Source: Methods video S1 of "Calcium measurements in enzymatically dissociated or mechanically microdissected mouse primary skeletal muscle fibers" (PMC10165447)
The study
A protocol for isolating single fibers from the flexor digitorum brevis (FDB), a foot muscle, of mice (12-week-old female C57BL/6JRj), by collagenase digestion or by mechanical microdissection, and then measuring calcium in them.

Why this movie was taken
It belongs to the microdissection part. The FDB is split lengthwise into digits, and one digit is held by its tendons at both ends in a dissection tray. Single electrical stimuli are applied with a pen-type electrode at supramaximal voltage (10 V or less) to test the fibers. The view is a single panel of unstained tissue without a fluorescent marker; colours are only those of the illumination. The protocol recommends a stereomicroscope with dark-field illumination, up to 40x, but the settings for this movie are not stated. No labels, clock or scale bar are visible in the two frames supplied; frame interval, stimulus times and the exact dissection stage are not given.

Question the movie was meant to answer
How, if at all, do the dissected fibers respond to electrical stimulation?

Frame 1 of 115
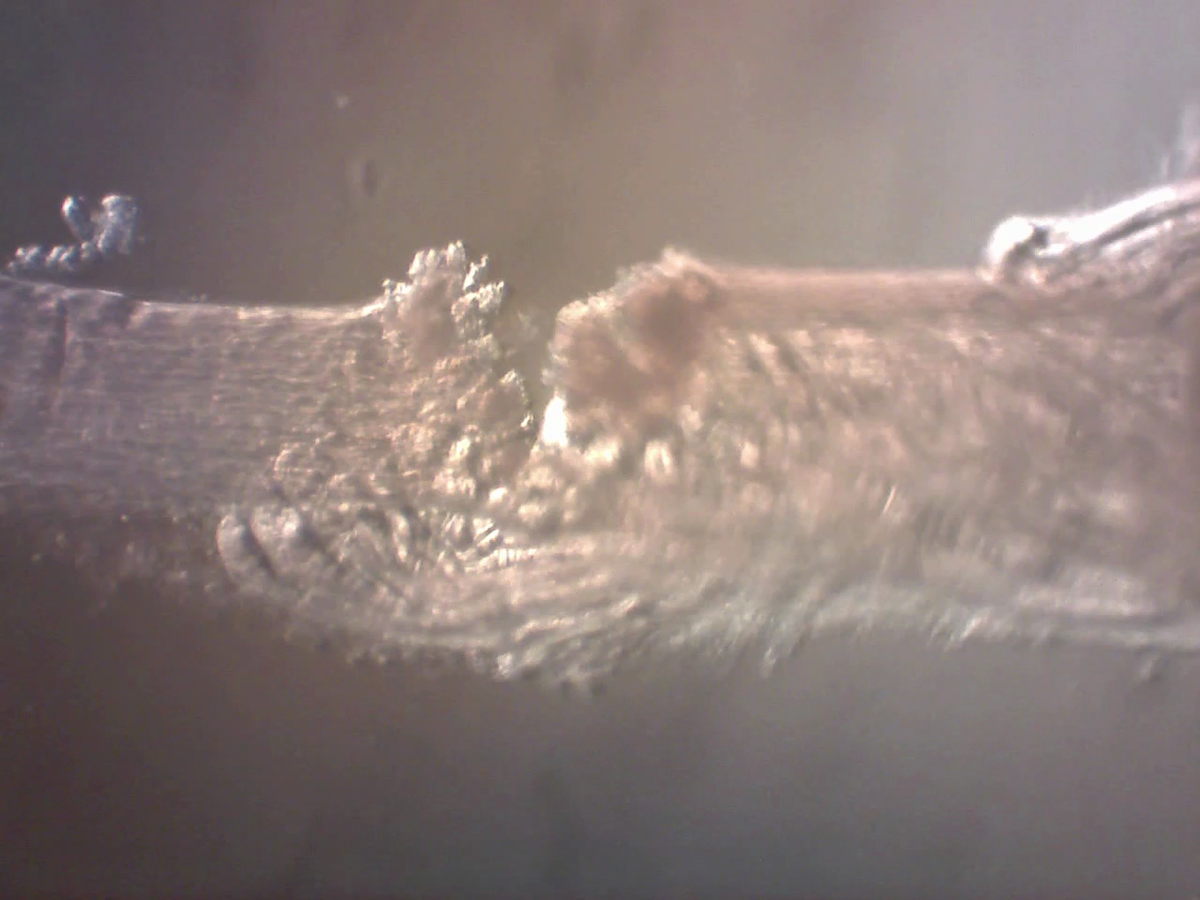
This digit of the flexor digitorum brevis is a bundle of muscle fibers held together by connective tissue and pulled on by a tendon at each end. Each fiber is one long multinucleate cell packed with sarcomeres. In a healthy fiber, a supramaximal pulse fires an action potential that spreads along the sarcolemma and into the T-tubules. Voltage sensors there (Cav1.1) open RyR1, the sarcoplasmic reticulum releases calcium, calcium binds troponin, and myosin pulls on actin; SERCA then pumps the calcium back and the fiber relaxes. The experiment asks which fibers still complete this sequence after dissection, with movement as the readout since no calcium dye is present.

The bundle is already badly injured on one side. Fibers there appear severed, leaving a notch between two ragged, clumped faces. Torn fibers usually admit bath calcium and hypercontract into such clots, which probably explains the opaque lumps, though recoil and crushed tissue could add to them. Along the opposite edge, wavy strands still bridge the injury; they may be surviving fibers, connective tissue or both. The finely lined, paler segment on one side is probably tendon or aligned fibers. A single still cannot show excitability or whether a stimulus has been given.

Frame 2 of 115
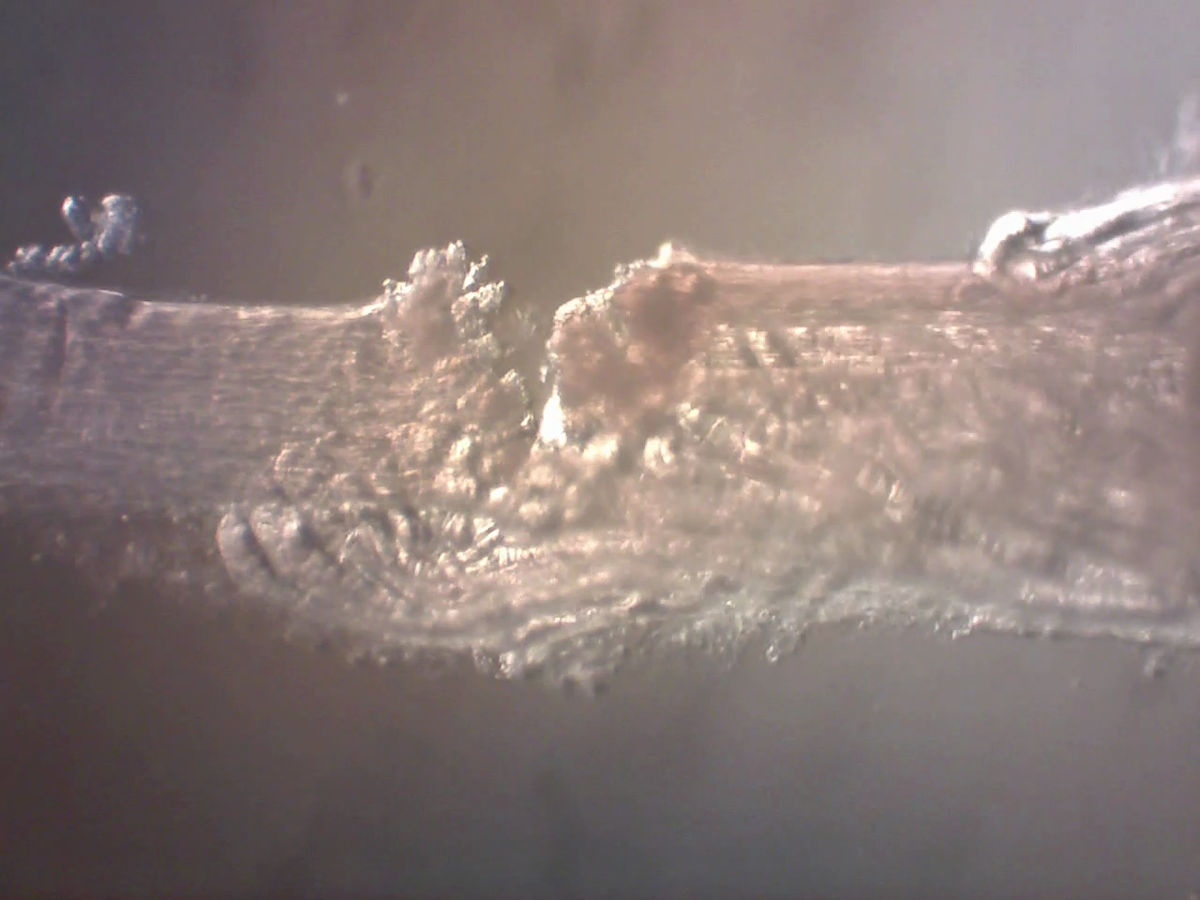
The muscle beyond the tear is settling at the end of a movement already under way in frame 1, while the finely lined segment and its clotted face stay still. This rules out a shift of the whole dish or camera. The upper fibers slide toward the notch, the fibers along the bridged edge slide the opposite way, and the whole width lifts toward the free margin by nearly 2% of the bundle's thickness. The segment is therefore swinging and shearing beside the bridge, not moving as one rigid block, and the notch narrows slightly as it does so.

The last part of a twitch would fit: as SERCA clears calcium and cross-bridges detach, the pull on the damaged bundle falls and it springs back. Two frames cannot separate that from recoil after a push by the electrode or a tug on the tendon, or say for certain which frame is the resting one. The longitudinal lines look crisper in frame 2 because detail in frame 1 was drawn out along the direction of travel, so this reports tissue that was moving fast and has slowed, not sarcomere shortening. The clotted tear faces keep their shape, as expected of damaged, non-responding ends.

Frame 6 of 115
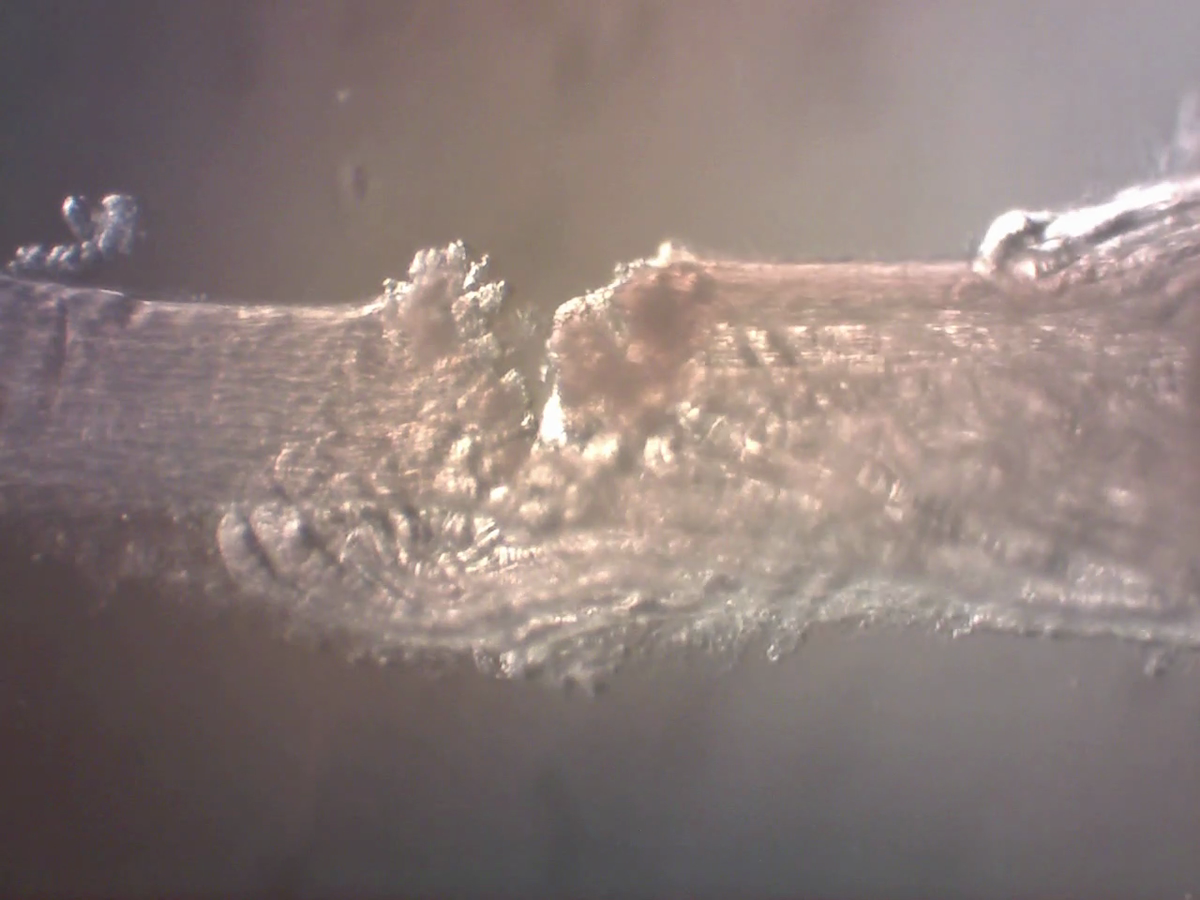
The muscle is now mechanically quiet. The tear faces, the upper fibers beyond them, the wavy bridging strands and the finely lined segment hold almost exactly the positions they had in frame 2, with only a slight common drift, and no fiber visibly shortens or recoils.

This stillness supports frame 2 as the resting position, and the preceding shift as the end of a relaxation or of a mechanical disturbance. Had it been the start of a single twitch, the movement should have reversed as SERCA returned calcium to the sarcoplasmic reticulum, but the tissue shows no return. A held push or a sustained contracture could also keep the tissue in place, and the unknown frame interval limits the timing argument.

Quiet fibers are not necessarily dead: intact fibers also lie still between pulses, with cytosolic calcium low and troponin–tropomyosin blocking myosin. With no stimulus times given, this interval cannot be counted as a failed response, but it gives a stable baseline for judging later movement.

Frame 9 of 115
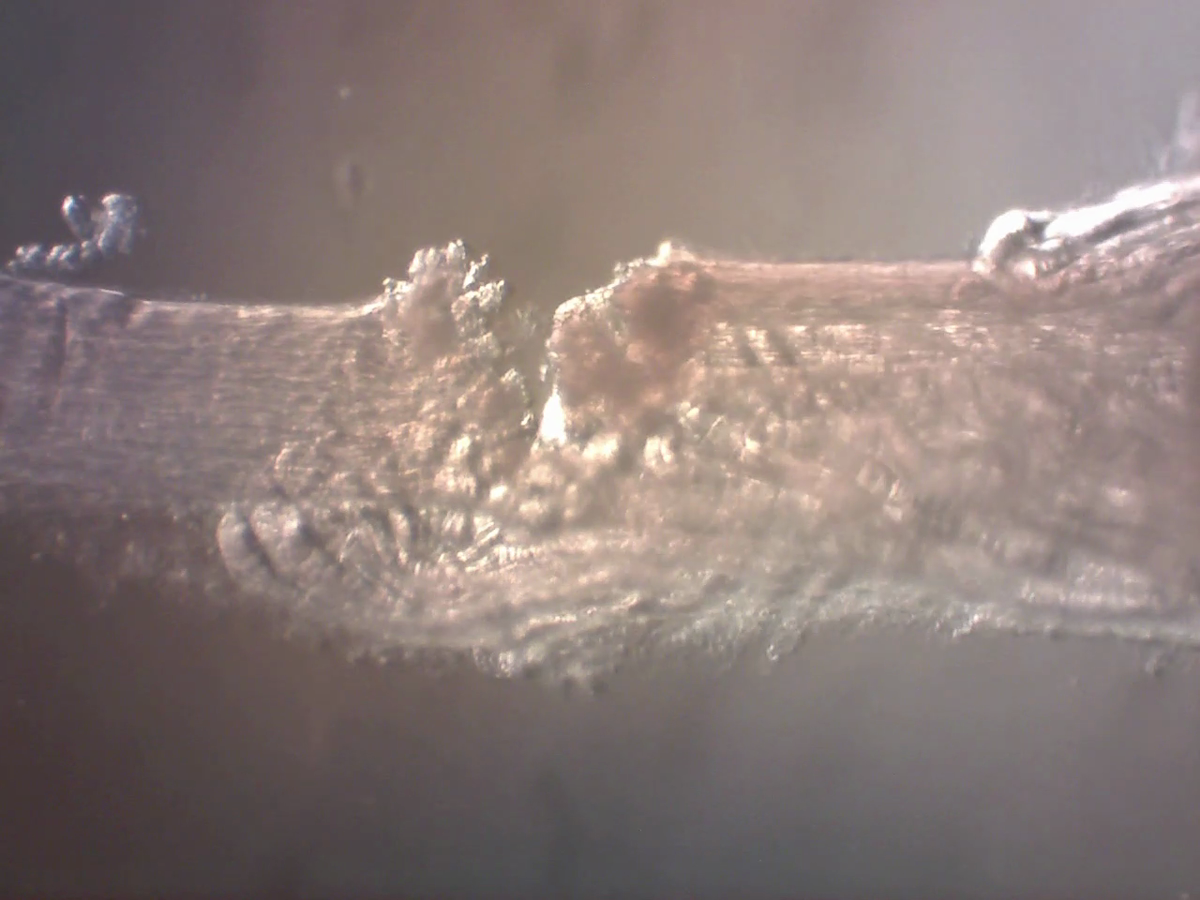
The muscle stays almost quiet from frame 6 through frame 9. The clotted tear faces, the upper fibers beyond them and the finely lined segment keep their positions, with no shortening that comes and goes in between. Only the bridged edge of the muscle slips, at frame 7, by about half a percent of the bundle's thickness, outward and toward the tear, and its fine detail softens; it then holds to frame 9. This could be a weak pull through the surviving strands or the first trace of a new movement, but it is too small to decide.

The hold elsewhere slightly strengthens the view that this is a resting posture, in which tendon tension, passive titin and connective tissue set the length of the fibers while few or no cross-bridges cycle. Stillness alone still cannot exclude a steady contracture or a held push.

The torn ends do not visibly retract or widen the notch either, so any hypercontraction there has probably finished or is too slow to see over these few frames. Whether the surviving fibers are excitable remains untested, because nothing here shows that a pulse was delivered.

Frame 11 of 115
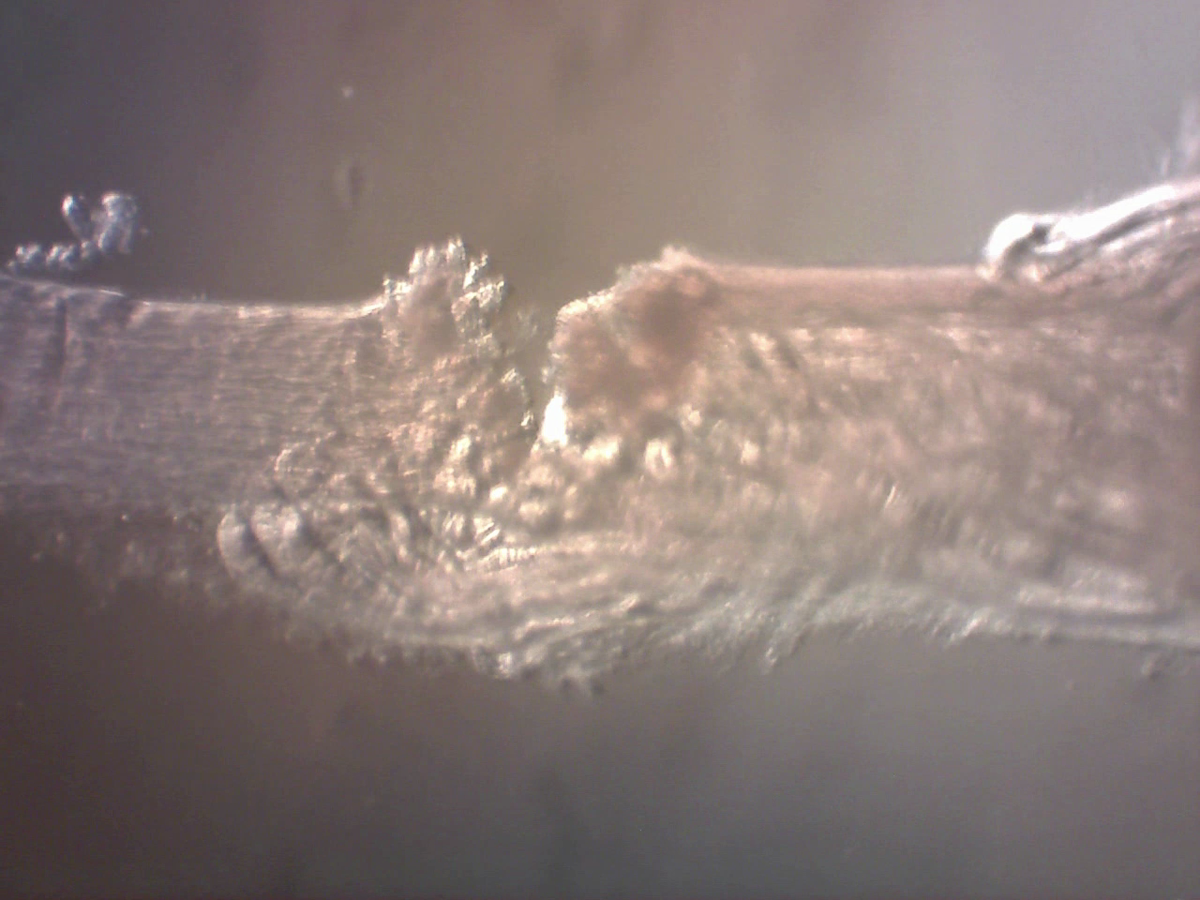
The muscle beyond the tear has probably begun a contraction, the first good candidate for a twitch from rest. After the quiet hold, the upper fibers shift between frames 9 and 10 toward their far attachment and toward the bridged side, by about 1.5% of the bundle's thickness. The bridged margin moves outward and slides the other way, toward the tear, and the position holds into frame 11. The finely lined segment and its clotted face stay still, so the whole dish did not move.

This reverses the shift into frame 2 along the same directions. It supports frames 2–9 as rest and suggests that frame 1 caught an earlier event of the same kind.

A sudden rise in tension from calcium-activated cross-bridges would fit, but the visible fibers do not clearly shorten: along the upper edge the far end travels further than the torn end. The torn fibers are therefore probably being carried or slightly stretched, with the pull arising beyond the view or in fibers on the bridged side, and the notch opens a little. Fine detail is drawn out along each region's own direction of travel, so the softening reports mainly rapid movement; sarcomere length cannot be read. A tug or electrode push remains possible; a spontaneous return to the frame 9 position would favor a twitch.

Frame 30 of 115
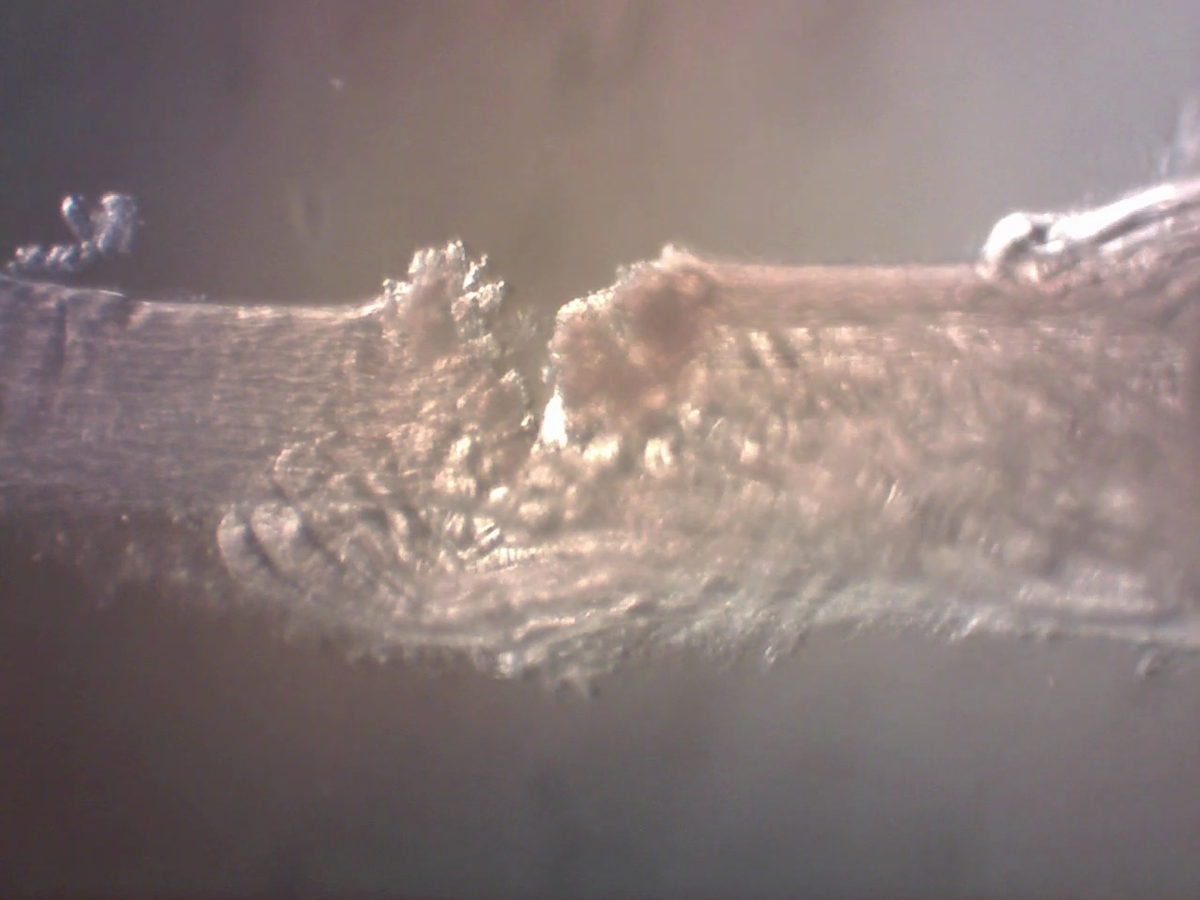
Some fibers beyond the tear are probably still excitable, because the muscle now moves and returns repeatedly. The displacement of frames 10–11 has mostly reversed at frame 12 and is complete by 15. The upper tissue is displaced again in frames 20–22 after a small lead at 18, is back near rest by 23, and shifts once more at 28–30, when the bridged margin leads and the upper fibers follow. This spontaneous return is what a twitch needs, and it argues against contracture.

The events are about ten frames apart, which suggests paced single pulses, each releasing calcium that SERCA then clears before the next. Rhythmic prodding with the electrode is not excluded.

The motion in frame 30 has the same pattern as in frame 10: upper fibers go toward the far attachment, the bridged margin toward the tear, and the notch opens slightly. It looks about a third smaller in the upper fibers, but each event is caught in only one or two distinct images, so a different phase could explain that as well as a weaker response. The clotted faces keep their shape, and the finely lined segment moves far less than the muscle, consistent with passive tendon or non-responding fibers.

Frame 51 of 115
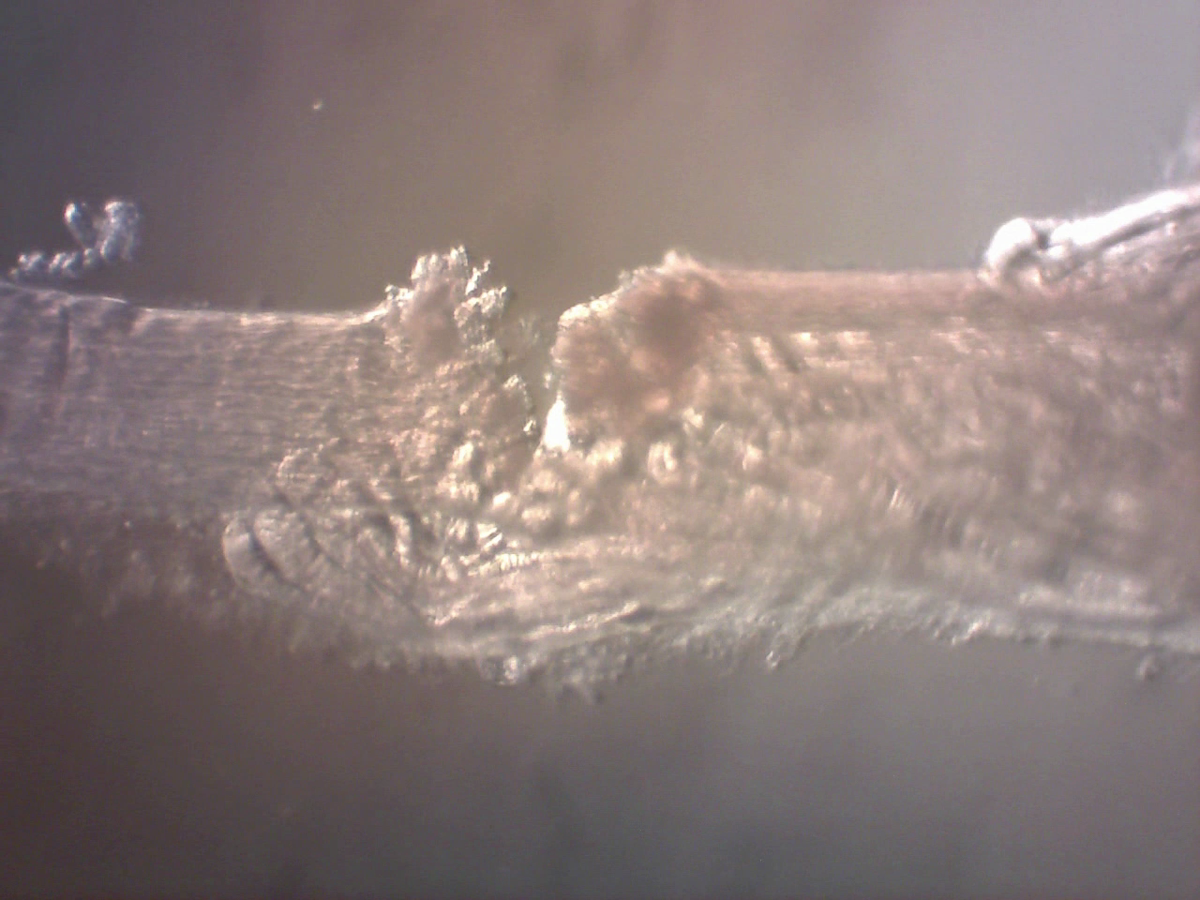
The muscle beyond the tear keeps responding in the same way, with no progressive contracture. It returns to rest by frame 33, moves again at 38–42, rests at 43–45, and is displaced again at 48–51. This continues the ten-frame rhythm and probably reflects paced twitches: calcium release briefly drives cross-bridges, then SERCA reuptake allows a longer relaxed interval. Upper fibers still travel toward the far attachment by 1–1.5% of the bundle's thickness while the bridged margin slides toward the tear, so much of the movement lies within the plane of the bundle. The opposite clotted face also blurs at 48–50, so the disturbance reaches both sides of the tear. Without a stimulus marker, rhythmic electrode contact remains possible.

Between frames 30 and 51 both torn faces, the bridging strands and the finely lined segment also drift together by 1–2% of the bundle's thickness toward the bridged edge, mostly after frame 43. Their spacing is nearly preserved, which fits the preparation settling or the view shifting, not net contraction. The notch opens slightly in each event and closes again, and the clotted faces keep their shape, suggesting that repeated activity is not visibly extending the injury.

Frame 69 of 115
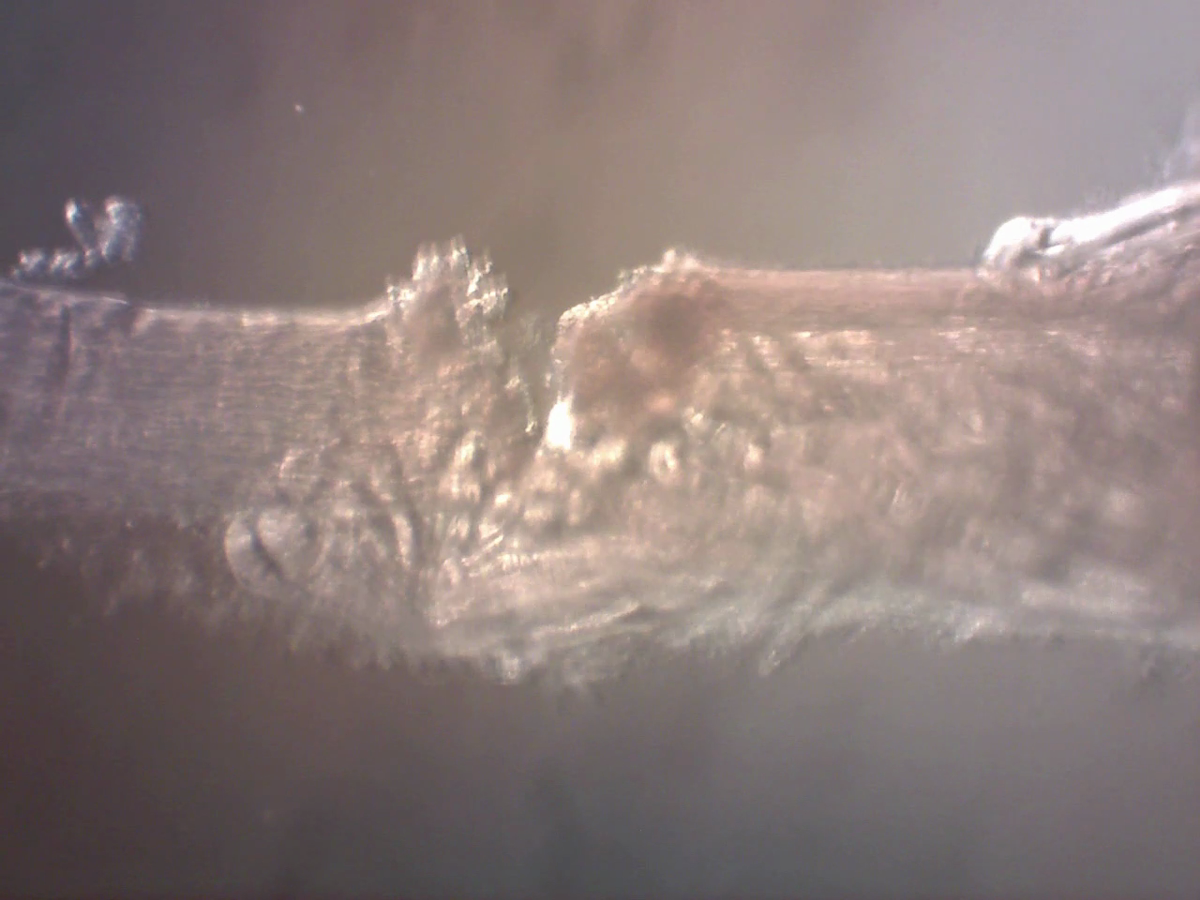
The fibers beyond the tear probably still twitch and relax about as they did earlier, with no clear loss of response or build-up of contracture. The muscle is displaced at frames 59–63, back at rest from 64 to 68, and displaced again at 69, keeping the ten-frame rhythm. Each cycle is caught in only about four distinct images, so the onset and relaxation rates that would separate calcium release from SERCA uptake cannot be read, and a brief tap followed by elastic recoil could look similar.

At frames 59 and 69 the opposite clotted face and the bridging strands are also drawn out, toward the free margin, over roughly 4–5% of the bundle's thickness, while the upper fibers beyond the tear smear toward the far attachment. The two stumps thus move apart in different directions and the open side of the notch widens briefly. That is how a bundle held by strands along one edge should behave when tension rises: the off-center strands are pulled toward the line of force and the notch gapes. The movement therefore reaches across the tear, probably as a pull through the bridge, though direct activation of the strands is not excluded. The notch closes again at rest, so the remaining bridge is holding.

